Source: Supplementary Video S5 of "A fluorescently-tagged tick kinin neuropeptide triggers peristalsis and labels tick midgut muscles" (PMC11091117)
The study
The authors apply a kinin neuropeptide (kinin 8) carrying a red fluorescent dye (TMR) to midguts dissected from unfed adult female Rhipicephalus sanguineus ticks, to locate its receptor and to test whether the peptide affects midgut movement. A TMR-labelled peptide with the same residues in scrambled order is used for comparison.

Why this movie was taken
It shows one midgut, with its caeca, treated with the scrambled peptide (10 µM, 1 min, then rinsed twice) and placed in saline under a coverslip that leaves it room to move. It was filmed through a dissecting microscope, not by fluorescence. Single panel, black side bars. Any red is an overlay from tracking software (EthoVision) marking pixels that changed between successive analysed images; it is not the dye. Original recordings lasted 1 min at 30 frames/s, analysed at 7 images/s; the timing of this file is not stated. The recorded field is about 4 × 3.5 mm; no scale bar or clock.

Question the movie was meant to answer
Does the midgut move after this treatment and, if so, where, how and how much?

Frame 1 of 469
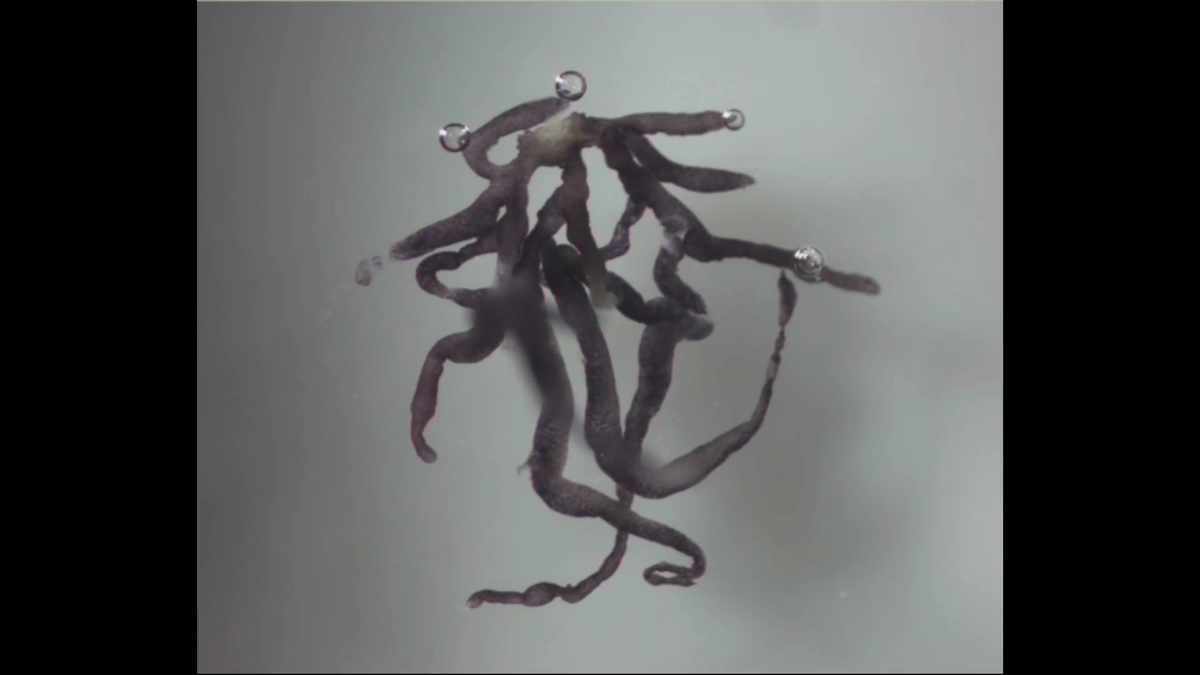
The tick midgut is a blood-storage and digestion organ: a small central ventriculus gives rise to blind-ended caeca, here several short ones near the pale tissue at the hub and several long ones coiling away from it. In ticks, a single-layered epithelium takes up blood and digests it largely inside its cells, while a thin outer mesh of circular and longitudinal muscle squeezes and bends the tubes, mixing and shifting their contents. The dark walls and lumen of this unfed adult probably hold pigmented residue from the nymphal blood meal.

Kinins act through a G protein-coupled receptor that typically raises intracellular calcium, and in insects they stimulate gut muscle. The scrambled peptide has the same residues and dye but should not activate that receptor, so this gut reports spontaneous contraction plus any effect of dissection and handling.

The caeca appear intact but unevenly toned: some are plump, while others narrow into beaded segments, and one long caecum ends in a tight hook. These shapes suggest regional muscle tone or uneven filling, and one frame cannot separate them. The tracker marks only thin, broken caecal edges, consistent with slight wall movement, but drift or vibration of the free-lying organ would look the same.

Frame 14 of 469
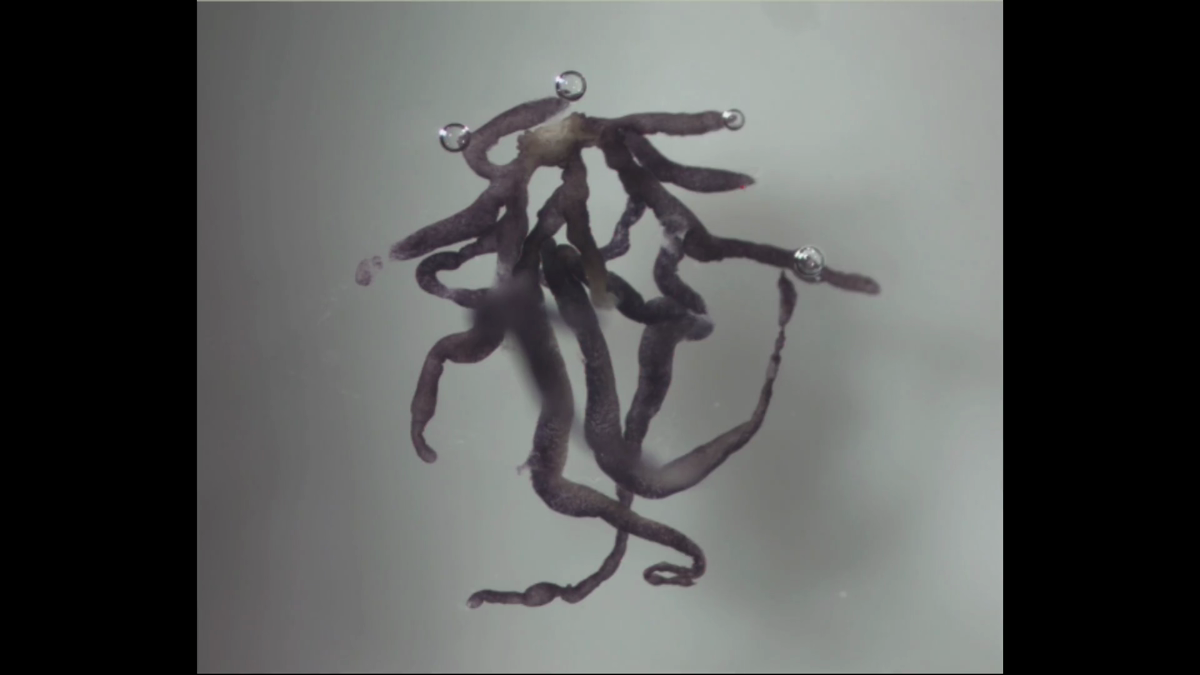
The midgut is almost at rest: the ventriculus stays put, and no caecum visibly shortens, bends or passes a constriction along its length. The beaded segments and the tight terminal hook keep their form, so these are standing shapes, set by sustained muscle tone, uneven filling or the way the tissue settled, rather than waves caught in passing.

The scattered edge marks seen at the start have faded together across many caeca. That favours a brief shift of the whole preparation or a tracking start-up effect over wall contraction, which should be more local.

The tracker now picks out mainly the blind tip of one short caecum near the ventriculus. Marking confined to one tip, while its neighbours are quiet, would fit a small twitch of the muscle mesh there, probably spontaneous since the scrambled peptide should not engage the kinin receptor. The displacement is too small to see in the outline, so passive sway of a free end remains possible.

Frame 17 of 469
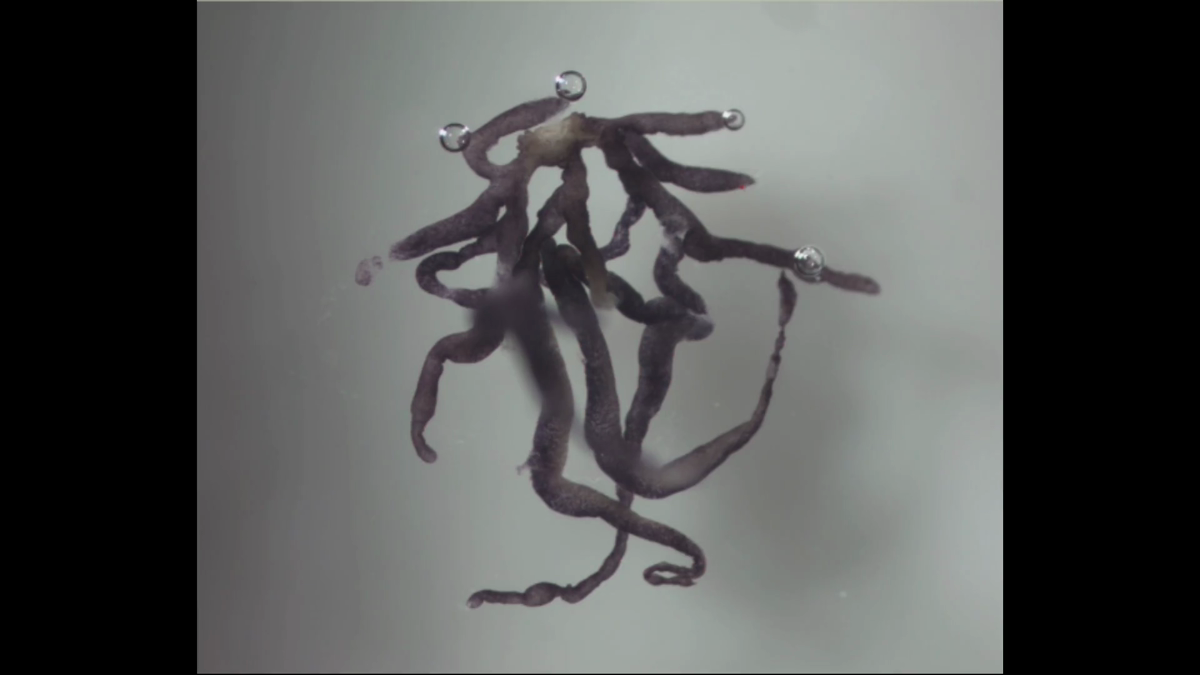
The midgut remains at rest over these few frames. The ventriculus, the long caeca, the beaded segments and the terminal hook all hold their shape, and no constriction travels along any tube. Muscle tone may be holding some of these shapes, but no new contraction is visible.

The main activity the tracker reports is still in the same short caecum, along one flank just behind its blind tip. A ring of circular muscle tightening there should draw in both flanks, and a bend should carry the tip, yet the tip stays in place to well within a micrometre. The mark sits where a minute tag of tissue projects from the flank, so flicker or sway of that tag explains it more simply than muscle. The mark's persistence adds little support for a sustained twitch, because neighbouring frames may display the same tracker comparison. So far this gut shows no movement that can be assigned to its muscle after the scrambled peptide.

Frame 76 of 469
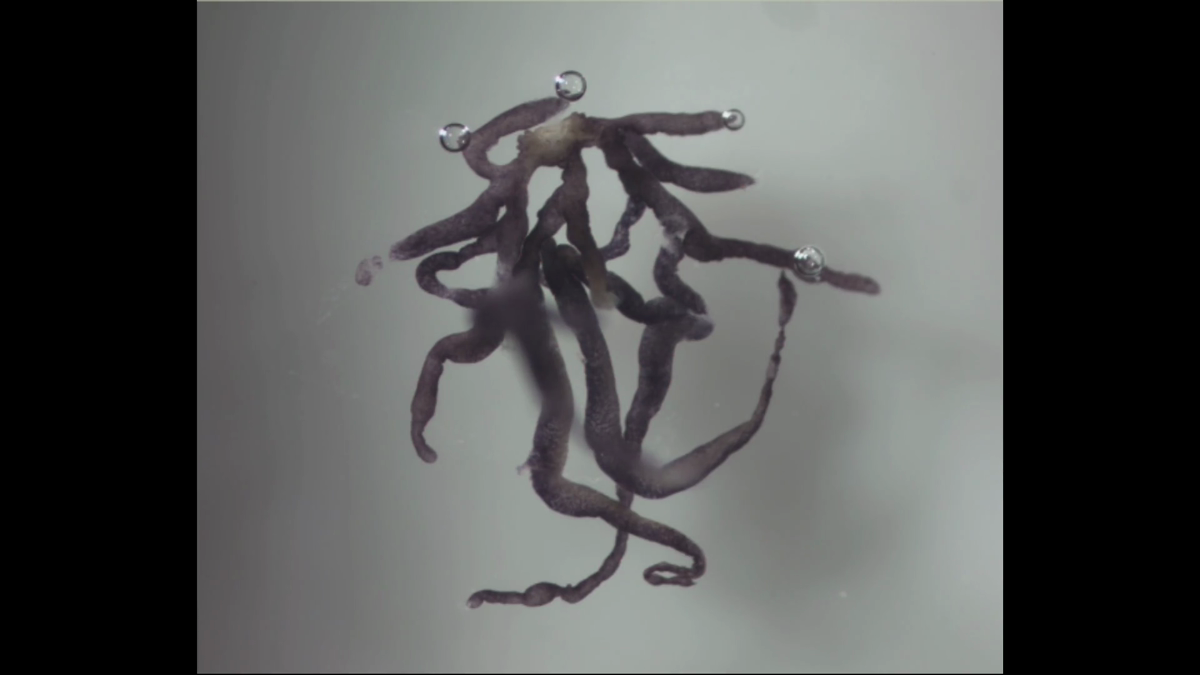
The midgut shows one faint, brief disturbance early in this stretch and is then quiescent. The mark near the tip of the short caecum strengthens, and for a moment the tracker also touches the bent caecum and a soft, out-of-focus strand beside the raised long caecum, probably another segment of gut. The strand shifts by roughly 2 µm and drifts back. Marks on bubble rims and on one short caecum follow at once, so a small mechanical disturbance fits at least as well as a muscle twitch. All marks are gone for most of the interval.

The ventriculus and the sharply focused caeca end within about half a micrometre of where they began, and the beaded segments and the terminal hook keep their form. This argues against slow contraction there: gradual tightening could escape a tracker that compares successive images, but it should accumulate into a change of shape. The muscle mesh is probably holding steady tone, or is simply relaxed around the lumen contents. That fits a scrambled peptide that does not engage the kinin receptor, but stillness alone cannot show that this muscle remains able to contract after dissection.

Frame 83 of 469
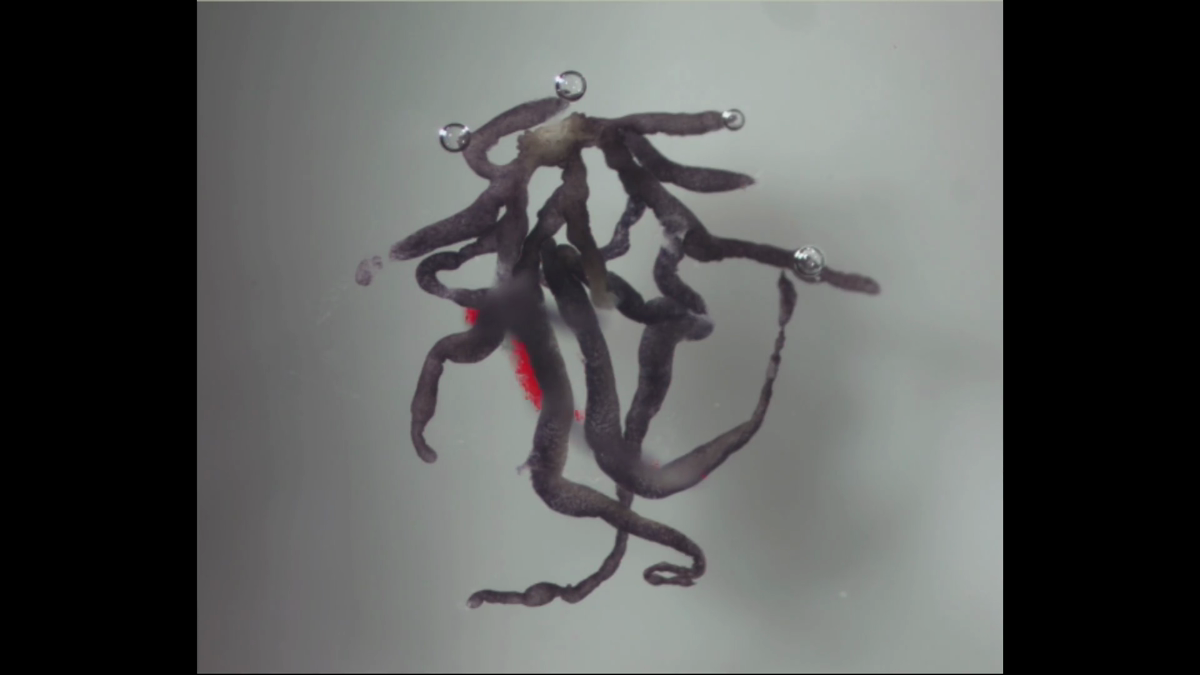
The midgut breaks its rest with an abrupt, local movement in the proximal part of one long caecum, where the tube arches out of the focal plane. The tracker is silent until the last moment, then marks a long strip of one flank, with small patches on the opposite flank, beside the adjoining bent caecum and, faintly, near another raised loop. Just before this, the soft strand beside the raised caecum had already shifted by a few micrometres. The tube beyond, its terminal hook and the ventriculus stay put.

Uneven marking of the two flanks fits a small sideways bend or roll better than a symmetrical ring constriction; the overlay hides the flank itself, so its direction cannot be judged yet. Longitudinal muscle shortening on one side, probably spontaneous, could do this without displacing the whole organ. Because the marks fall mainly on raised, out-of-focus segments, a slight change of height or focus could exaggerate the movement or mimic it. If muscular, it is the strongest activity so far, and shows that some contractility survives dissection; no wave travels along the caecum.

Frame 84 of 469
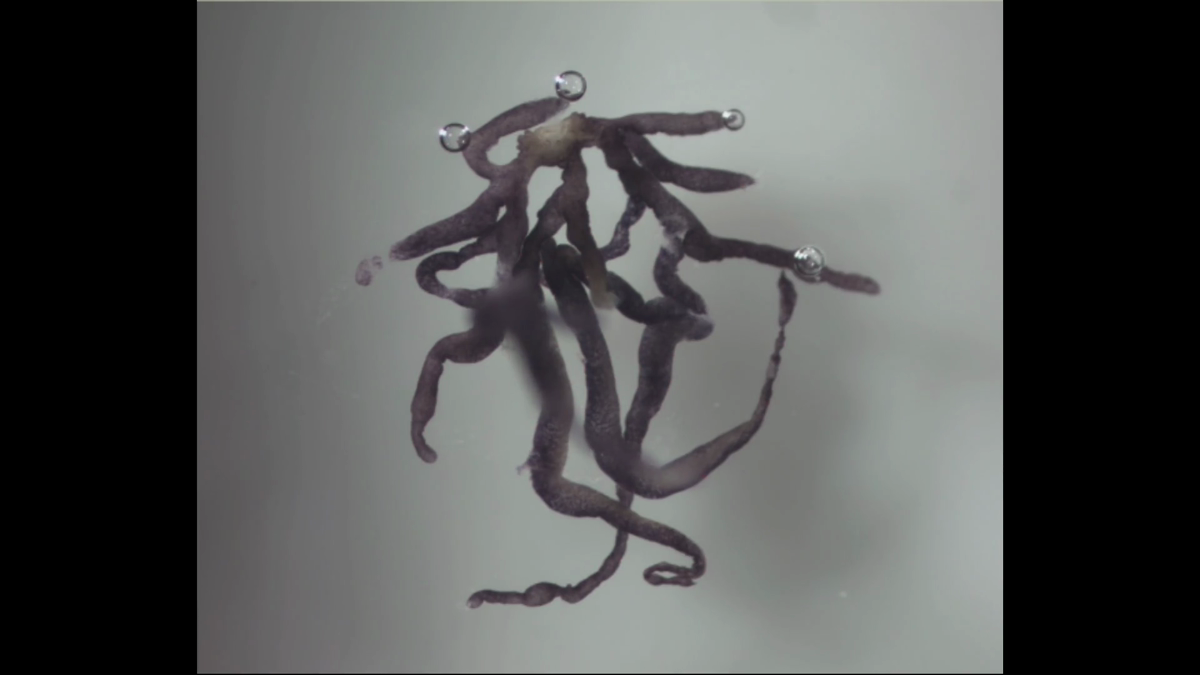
The caecum that moved holds its new position for the moment: with the marks gone, the soft flank of its raised proximal part lies about 5 µm further out than before the event. The change was therefore real in the image and not only an overlay. A second raised loop has shifted slightly in the same instant, and dark blur has spread a little where the smaller patches were, while the tube's sharply focused distal part and the ventriculus hold their places.

The flank has bulged or leaned outward, so a ring of circular muscle narrowing the tube here is unlikely. A short pull by longitudinal muscle could roll or lean the arch sideways. However, several raised segments shifting together, while everything in focus stays still, fits a small change of height or support at least as well. Whether the tube now recovers will help separate a twitch from a one-way settling. Contractility after dissection remains unproven in this gut, which shows no coordinated motility here after the scrambled peptide.

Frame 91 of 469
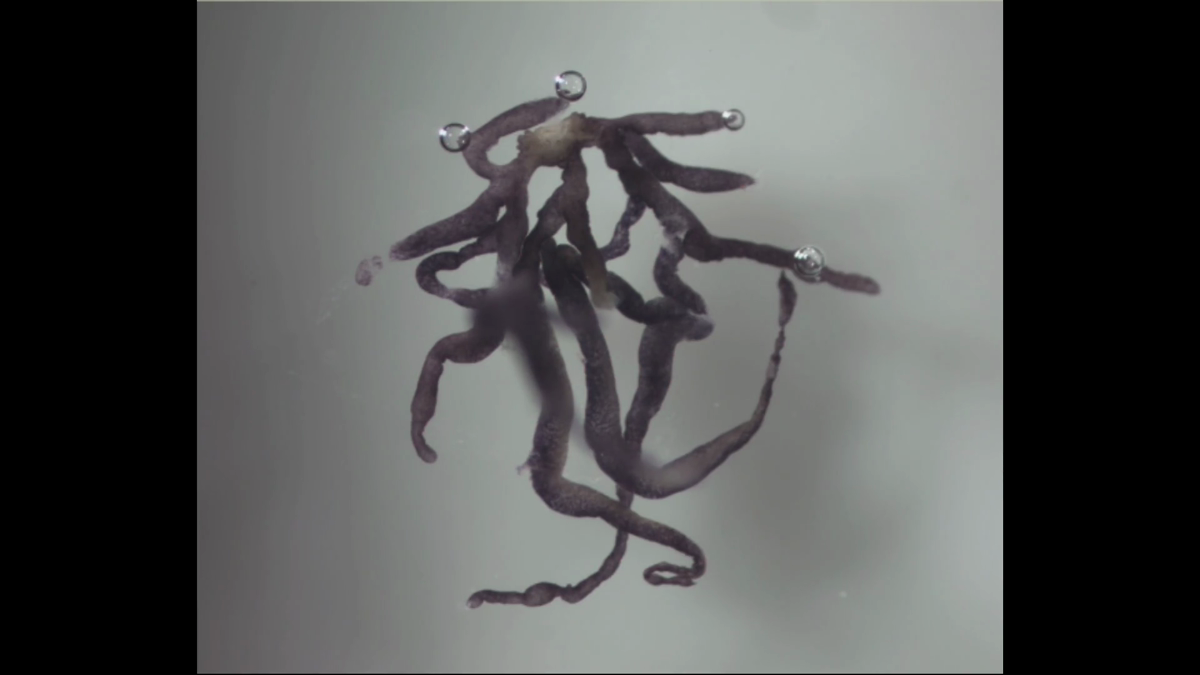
The raised caecum recovers. After its abrupt outward step, the soft flank slides back over about five frames, under a second, to where it had lain during the earlier quiet period. The bent caecum and the second raised loop ease back with it, and the ventriculus and blind tips hold their places. The return is slower than the step, which is probably why the tracker, comparing successive images, marks none of it.

This argues against a one-way settling. A fast displacement followed by a slower return is what a single muscle twitch would give, as calcium is pumped back out of the cytosol and the stretched wall pushes the tube towards its former shape. A knock to a loosely supported arch that then springs back would look the same, and the shared movement of separate raised segments favours such a mechanical cause. No second step, rhythm or spreading activity follows.

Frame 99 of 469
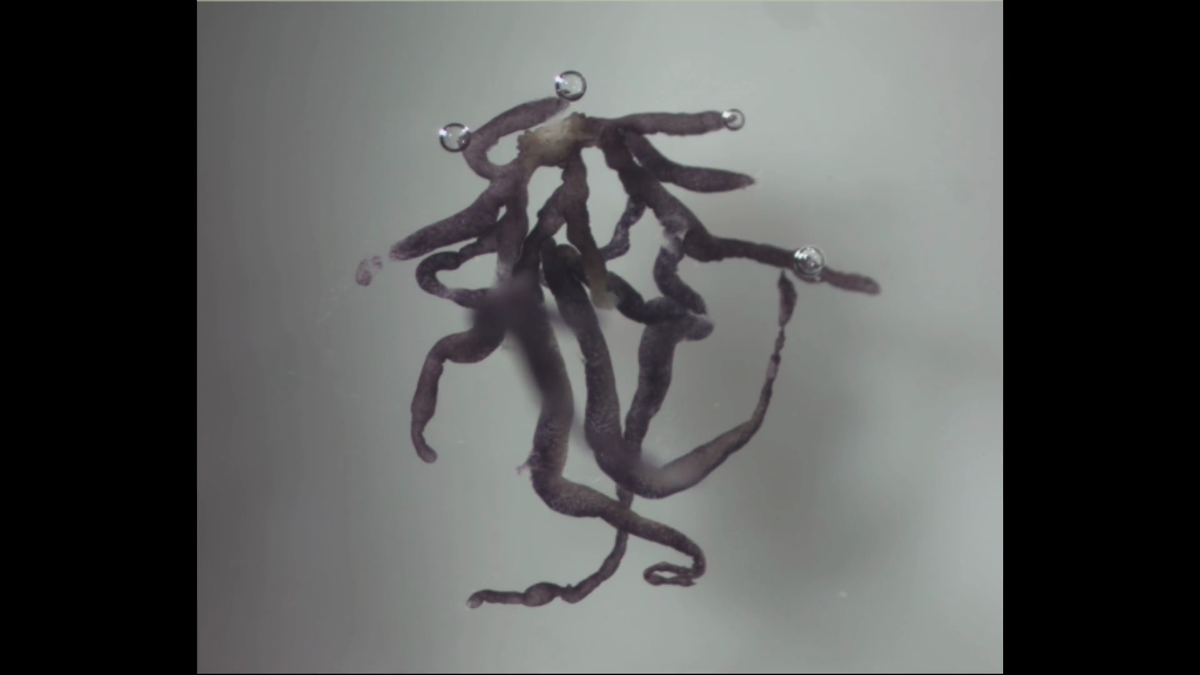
The midgut is quiescent again. The raised long caecum, already back from its step, creeps by only another micrometre or so and does not twitch again. The ventriculus is still, and the caeca keep their width, bends and tip positions, including the narrow, beaded end of the long caecum that curves up toward a neighbouring caecum. The tracker marks nothing; the faint change in shading beside the gut lies in the background and does not come from moving tissue.

The beaded end is a useful place to look, because a thin tube should show even a small squeeze by its circular muscle as beads that shift or change width. These beads do neither, so their constrictions are standing ones, held by steady tone or simply by uneven contents. The completed recovery followed by quiet makes the earlier step a single, isolated event, either one twitch or one mechanical knock, rather than the start of rhythmic contraction.

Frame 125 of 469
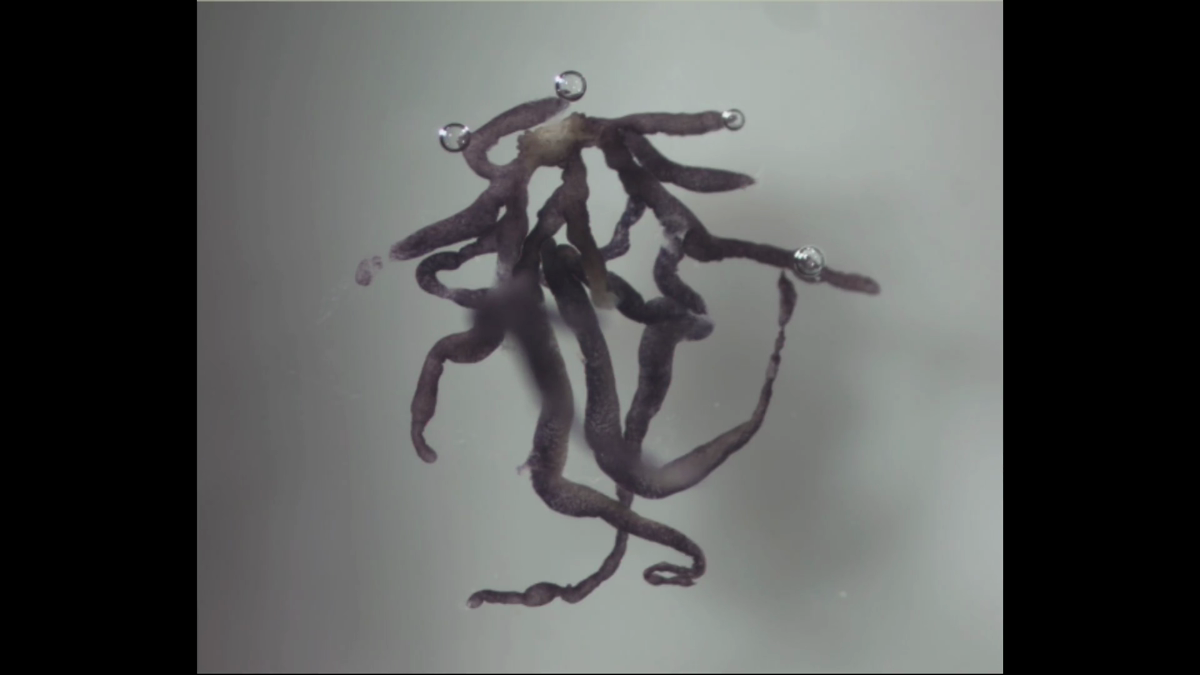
The midgut stays at rest, with no visible contraction in the ventriculus or any caecum and no tracker marks at the sampled moments. The beaded caecum offers a sensitive check, because its blind tip almost touches a neighbouring caecum. If longitudinal muscle shortened or bent either tube, the narrow gap between them should change, yet it stays constant and the beads keep their spacing. The only change is faint shading in the background, away from the tissue.

If the recording runs for about a minute, the quiet since the earlier step now lasts roughly six seconds. Any rhythm strong enough to move an outline must therefore be slower than that, or absent; very weak activity of the wall would not show at this magnification. The muscle mesh is probably relaxed or holding steady tone, as expected if the scrambled peptide does not activate the kinin receptor. The stillness leaves that step as an isolated event, and does not show whether muscle or a mechanical knock caused it.

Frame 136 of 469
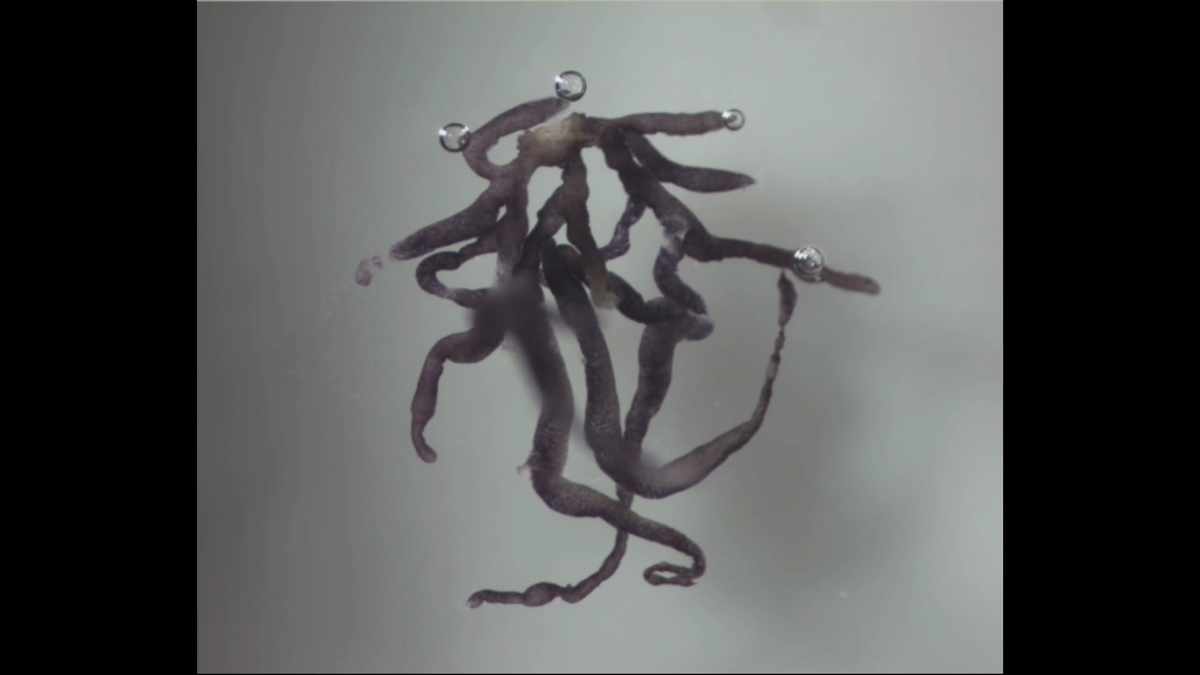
The midgut remains at rest: the ventriculus, the long coiling caeca and the short caeca all hold their shape, and the tracker marks nothing at the sampled moments. The beaded caecum again keeps both its bead spacing and the small gap between its blind tip and the neighbouring caecum, so neither tube has measurably shortened, bent or squeezed its contents along.

This extends the quiet without adding a new kind of evidence. The muscle mesh is probably relaxed or holding steady tone, as expected if the scrambled peptide leaves the kinin receptor inactive, though muscle weakened by dissection would look the same.

